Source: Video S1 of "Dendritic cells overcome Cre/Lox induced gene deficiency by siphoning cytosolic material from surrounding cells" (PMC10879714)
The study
The authors co-culture mouse dendritic cells with other cell types whose contents are dye-labelled, and use flow cytometry and live confocal imaging to ask whether and how material from the donor cells gets into dendritic cells.

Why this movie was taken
It accompanies co-culture experiments in which dendritic cells were either mixed with donor cells or held apart from them. Green is GFP, expressed by the MutuDC1 dendritic cell line. Magenta is most likely SYTO62, a far-red nucleic acid dye loaded into the donor cells before mixing; the colour key is not stated. Donors are probably COCA mouse keratinocytes, the cells used in this part of the paper, but the video title says only donor cells. Grey appears to be transmitted light. Single panel, one field, untreated as far as stated. Live imaging was done in chamber slides at 37°C and 5% CO2. 34 frames; frame interval, total duration and scale are not given.

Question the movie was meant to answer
Does the donor-cell label seen in the dendritic cells change over time, and if so, in which dendritic cells?

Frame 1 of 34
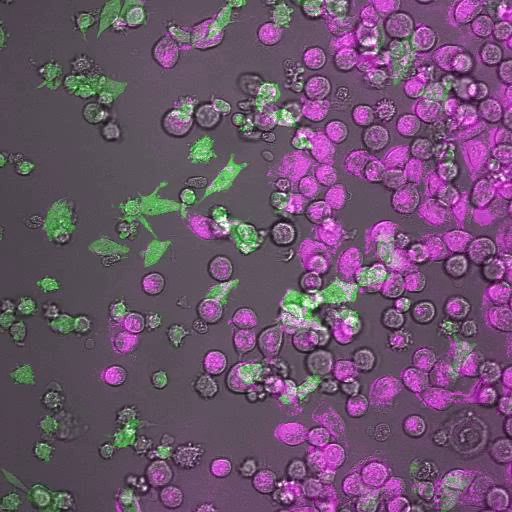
The system is a mixed culture of antigen-sampling dendritic cells and dye-loaded donors, probably keratinocytes. MutuDC1 cells resemble conventional type 1 dendritic cells [PMC4101877], which in other work take up material from dying cells and cross-present its antigens to CD8 T cells [PMC8320529]. Donor contents could reach them by engulfment, by nibbling of live neighbours, through released vesicles or RNA, or through direct cytoplasmic connections. SYTO62, the likely label, binds RNA and DNA non-covalently, so free dye leaking from donors is another possible route. The movie tests whether dendritic cells gain label, and whether contact matters.

At the start the two populations are only partly mixed, which provides a natural comparison. Donors crowd one side, many still round and some flattened, with label spread through the cell body and varying widely between cells; a few look almost unlabelled. Dendritic cells in the donor-poor area are GFP-positive with little visible donor label, some spread with tapering processes, others small and ruffled. Where dendritic cells lie over donors, GFP and donor label coincide, which overlap could produce without transfer. A spindle-shaped dendritic cell lodged between two round donors is different: it has pale mixed patches outside both donor outlines. Some dendritic cells may therefore already carry donor material, so label seen later need not be a new gain. Small, granular, blebbed bodies suggest some cells are dying, so engulfable debris is probably already present.

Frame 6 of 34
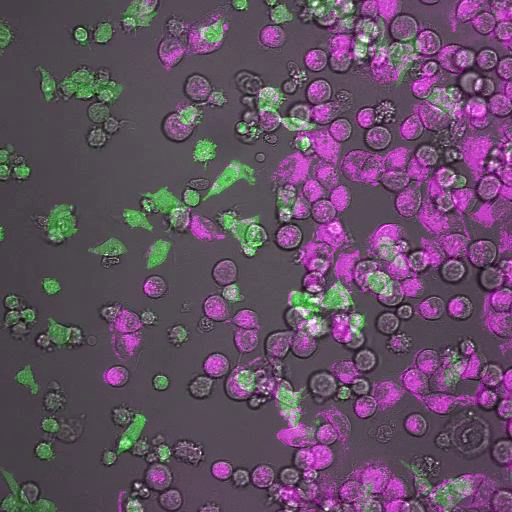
The dendritic cells are sampling their surroundings by constantly remodelling their shape, while most donors stay put. In the donor-poor area, a branched cell group draws in its long processes and resolves into separate compact cells, and a small ruffled cell stretches into a smooth spindle late in the interval. Such switching probably reflects actin-driven protrusion and retraction, which in other work serves both migration and antigen capture.

Contacts with donors are also remodelled. A dendritic cell beside the debris-rich cluster extends across open space until it reaches a flattened donor, with mixed signal along its body. The spindle-shaped cell lodged between two round donors shortens into a small compact cell and almost loses contact with the lower one; its pale mixed patch remains in the cell body, clear of both donors.

These two cells carry mixed signal outside donor outlines, so overlap cannot account for all of it. They had it from the first frames, however, so the movie has not shown how or when they acquired it. Isolated dendritic cells remain essentially GFP-only. The faint donor-channel haze between cells fades early, which could mean less free dye or simply an imaging change, so small changes in label should be read cautiously.

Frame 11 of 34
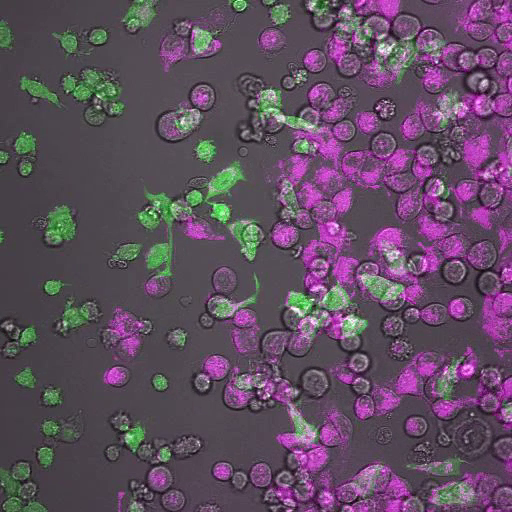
Dendritic cells are now actively making contact with donors, which gives contact-dependent transfer a chance to occur. In the donor-poor area, one dendritic cell sends a long, thin process past a neighbouring dendritic cell. It lengthens over several frames, reaches a round labelled donor late in the interval, and ends there in a small spread foot. Such growth probably relies on actin pushing the tip forward and adhesion anchoring it. The process carries no obvious donor label, and nothing here shows that the two cytoplasms are joined.

The compact cell with the pale mixed patch returns to the lower of its two round donors, spreads over it, then throws out a curved arm on the far side. The donor label there looks weaker and mixed with GFP, which could mean uptake, but a dendritic cell overlying the donor would look the same, and this cell carried mixed signal before it spread. The cell from the debris-rich cluster stretches further and wedges its mixed-signal foot between donors.

Dendritic cells without donor contact remain GFP-only, including a spindle-shaped one that migrates in, so there is still no sign of general labelling by free dye.

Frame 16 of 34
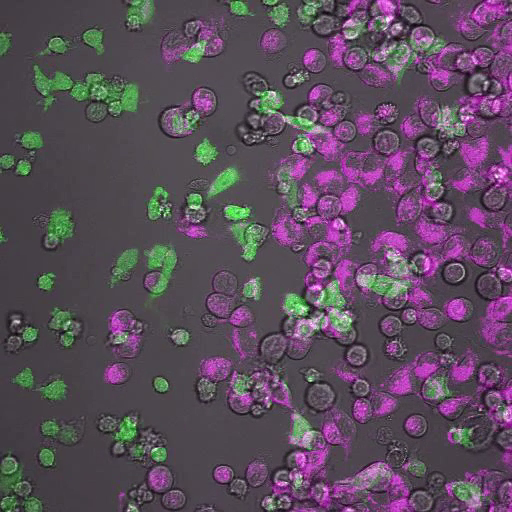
The dendritic cells are turning brief contacts into closer ones, and one leaves a contact carrying mixed signal. The cell that had spread over a donor withdraws its curved arm, pulls off and becomes compact beside it, with patches of donor label mixed with GFP after the gap opens. Overlap does not explain these patches, but neither must this contact: the cell had similar patches before it covered the donor, and they are no stronger afterwards. The uncovered donor stays round and intact but has less than half the label it had before being covered, recovering only slightly, while the labelled neighbour below it loses far less. Nibbling could remove donor material in this way, but a shift of the donor in the focal plane could also dim it, and the dendritic cell shows no matching gain.

The cell with the long process moves its body down that process, from its earlier group to the anchored donor, then wraps around the donor's flank. The foot therefore probably acted as a traction point. The part of that donor left uncovered keeps its label, and the dendritic cell shows no clear gain yet.

Isolated dendritic cells remain essentially GFP-only despite continuing shape changes, which again argues against general dye leakage.

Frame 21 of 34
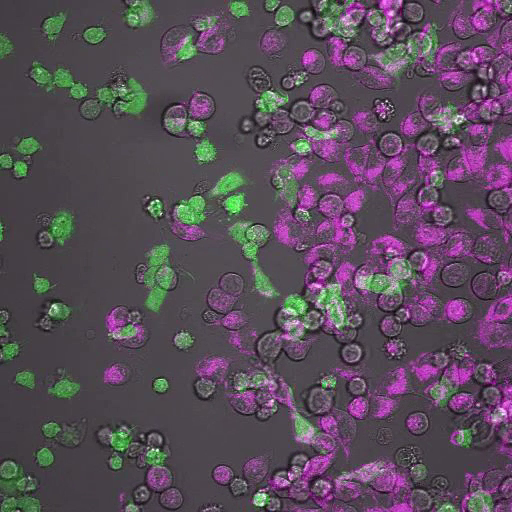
The dendritic cell with mixed signal now carries it away from the donors, which shows that the material belongs to the cell or its surface and not to an underlying donor. It sends a process away from the intact donors, turns into a triangular then spindle shape, and crawls into the gap between a dendritic cell group and the donor-dense side. Speckled donor label travels with it, most obviously toward its advancing end. Internal vesicles, free RNA-bound dye and surface-attached fragments remain possible, and the pickup itself probably predates the movie.

The dendritic cell wrapped around the anchored donor has spread over it, with a neighbouring dendritic cell joining. The donor's label, still plain on its uncovered side two frames after the previous view, almost disappears by the next frame as it is enclosed. That is too abrupt for gradual dye loss, but masking is as likely as uptake, and the dendritic cells gain no obvious label.

In the group above, another dendritic cell spreads across a granular, weakly labelled cell beside a flattened donor, probably sampling a dying cell, though engulfment is not shown. Dendritic cells far from donors remain essentially GFP-only, so label is found only in cells near donors.

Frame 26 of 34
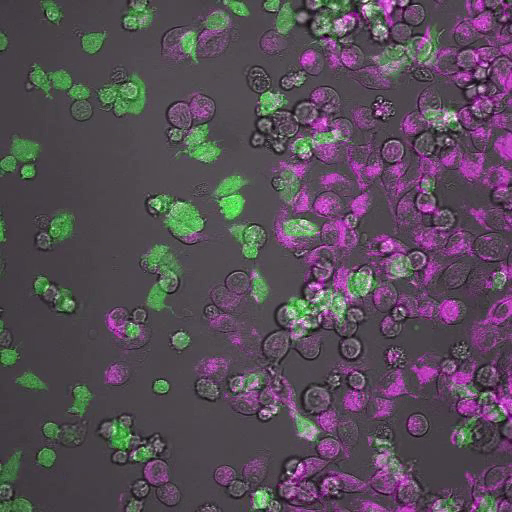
The dendritic cells keep engaging and releasing donors, and these contacts have different outcomes. The cell carrying donor label briefly pushes out a process, withdraws it and shortens into a compact spindle. Its label stays at its margins while it is clear of donors, so the material has lasted beyond the contact; by the end of the interval a round donor touches it again. Inside versus surface-attached is still unresolved.

At another round donor pair, nearer the top of the field, the dendritic cell signal covering part of one donor comes off. The neighbouring dendritic cells gather without clear gain, a granular body with little GFP remains beside the donor, and the uncovered donor looks intact and labelled. Contact therefore does not always yield detectable transfer, and a covering dendritic cell can mask donor label.

At the edge of the donor-dense area, a small, round dendritic cell moves onto a flattened donor and rapidly spreads into an oval. It already looked speckled before spreading, so its mixed signal is not clearly new and is partly overlap.

The anchored donor's far side emerges from its dendritic cells almost without label. Donors without dendritic cell contact also dim, but an isolated one still keeps about two-thirds of its starting signal, so general fading explains only part of this loss. Distant dendritic cells remain essentially GFP-only.

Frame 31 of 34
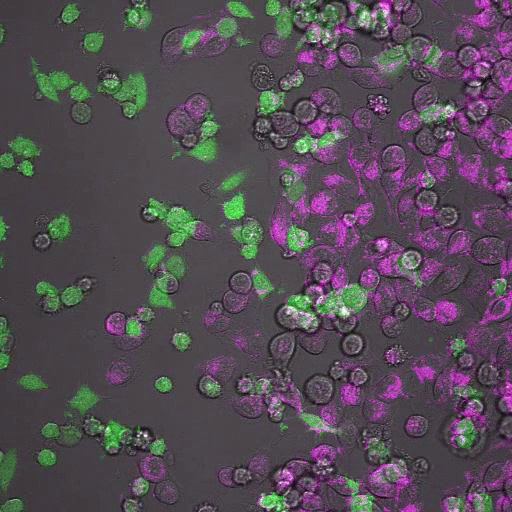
The dendritic cells are letting go of some donors, which tests whether earlier contacts transferred anything. In the group above the anchored donor, dendritic cells that had mounted a flattened donor draw apart midway through the interval; one rounds up, and the donor is exposed as a tapered cell that still carries weak label. There, masking by the overlying cells hid part of the donor, and the departing cells show no clear gain. The anchored donor behaves differently: its exposed side remains almost unlabelled, so masking alone no longer explains its loss. Release of dye, a change of focal plane or removal of material could, but the dendritic cell still attached to it stays GFP-only, so the label cannot be traced into it.

The oval dendritic cell on the flattened donor contracts, becomes ruffled and shifts toward that donor's edge. Speckled mixed signal stays with it, but it has not cleared the donor.

The label-carrying cell keeps patches near its margins as it reshapes against the round donor. The stretched cell from the debris-rich cluster lets go of a round donor and swings its foot into open space, taking mixed signal with it. Nearby, a GFP-only cell sends a branched process one way, withdraws it, then probes another way and retracts again, without visible gain. Distant dendritic cells also stay essentially GFP-only.

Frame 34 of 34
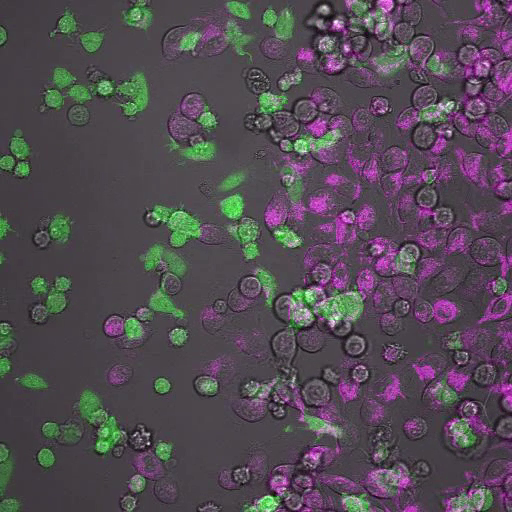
The dendritic cells finish the movie with a clean test of the oval cell's contact, and it shows no lasting gain. The oval cell slides to the tip of the flattened donor, narrows and pulls almost completely clear, leaving the donor intact and labelled. Some pale mixed signal leaves with the dendritic cell, but less than it showed while over the donor and no more than it had before it spread there. Overlap therefore probably supplied much of the earlier signal, and what remains may be older material.

The first label-carrying cell lengthens and curves along the upper of the two round donors it touched before, still holding small patches at its margin. The stretched cell from the debris-rich cluster keeps its mixed-signal foot in open space, clear of the round donor it released. The GFP-only dendritic cell attached to the anchored donor extends a thin process with a swollen tip toward a small round dendritic cell, then thickens it, without visible label gain, and the anchored donor it has partly uncovered is nearly unlabelled.

Distant dendritic cells stay essentially GFP-only to the end. Label is therefore found in a minority of dendritic cells near donors, and in the best cases it was there from the first frames. Contact seems important but not sufficient, and the movie does not resolve the route or show that the label still marks nucleic acid.

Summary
The dendritic cells sample their surroundings by repeatedly extending, attaching, spreading and retracting, probably through actin remodelling, while most donors stay in place. Times are frame numbers because no interval is given. At frame 1, isolated dendritic cells are essentially GFP-only, but one lodged between two round donors already has mixed patches outside their outlines. It shrinks by frame 6, spreads over one donor by frame 11, detaches by frame 16 and carries its patches through frames 21–34, with no rise in label. A second stretches from a debris-rich cluster with mixed signal from frame 3 and holds it in a foot that is in open space by frames 28–34. A third spreads on a flattened donor by frame 26 and has almost left by frame 34 with no more label than before. Another anchors a long process to a donor by frame 11, moves its body there by frame 16 and covers it by frame 21; the donor emerges almost unlabelled, yet the dendritic cell stays GFP-only. Donor label falls by about half overall, while distant dendritic cells stay essentially GFP-only. This fits local acquisition near donors better than general dye leakage.

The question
Donor label is found in a few dendritic cells near donors, but no dendritic cell clearly gains it during the movie, so the question is answered only in part. The best case detaches from its donor by frame 16 and keeps label while clear of donors until about frame 24, but it had that label at frames 1–6. The stretched cell also shows mixed signal from the start. The oval cell (frames 24–34) is weak evidence, because its signal falls as it leaves the donor. Contact is not sufficient: dendritic cells at the upper donor pair (frame 26), the tapered donor (frame 28) and the anchored donor (frames 19–34) show no clear gain. Distant cells stay GFP-only, with donor-channel signal at background. Overlap in the donor-dense area, acquisition before the movie, surface attachment and the assumed dye identity prevent a count of positive cells or identification of the route. In related work, Langerhans cells failed to acquire keratinocyte mRNA across a porous membrane [PMC9647004], which agrees with a need for contact.

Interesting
1. Two donors lost much of their label around dendritic cell contact without a matching gain in the dendritic cell. One fell to less than half between frames 7 and 12; the anchored donor's signal dropped sharply between frames 18 and 19 and did not return when exposed, while an isolated donor kept about a third to the end. The loss is clear; uptake, leakage, donor death and focus change are all possible, and uncontacted donors vary too. Track many donors with and without contact, using z-stacks, a viability dye and a donor membrane marker.

2. A dendritic cell's body followed its process to a donor (frames 11–16), suggesting that the process acts as a probe and traction point. Movement is clear; mechanism and target selection are guesses. Test with an actin reporter, Arp2/3 or myosin II inhibitors, and beads versus live or dying donors.

3. Donor label dims steadily and becomes patchier, including in donors without dendritic cell contact, and the label also fades in other co-culture movies of this study. Bleaching, dye redistribution, export or spreading could explain it. The dimming is clear, its cause unknown; it would also hide small late gains. Image donors alone at different light doses, with a covalent or genetically encoded label for comparison, and measure label in the medium.

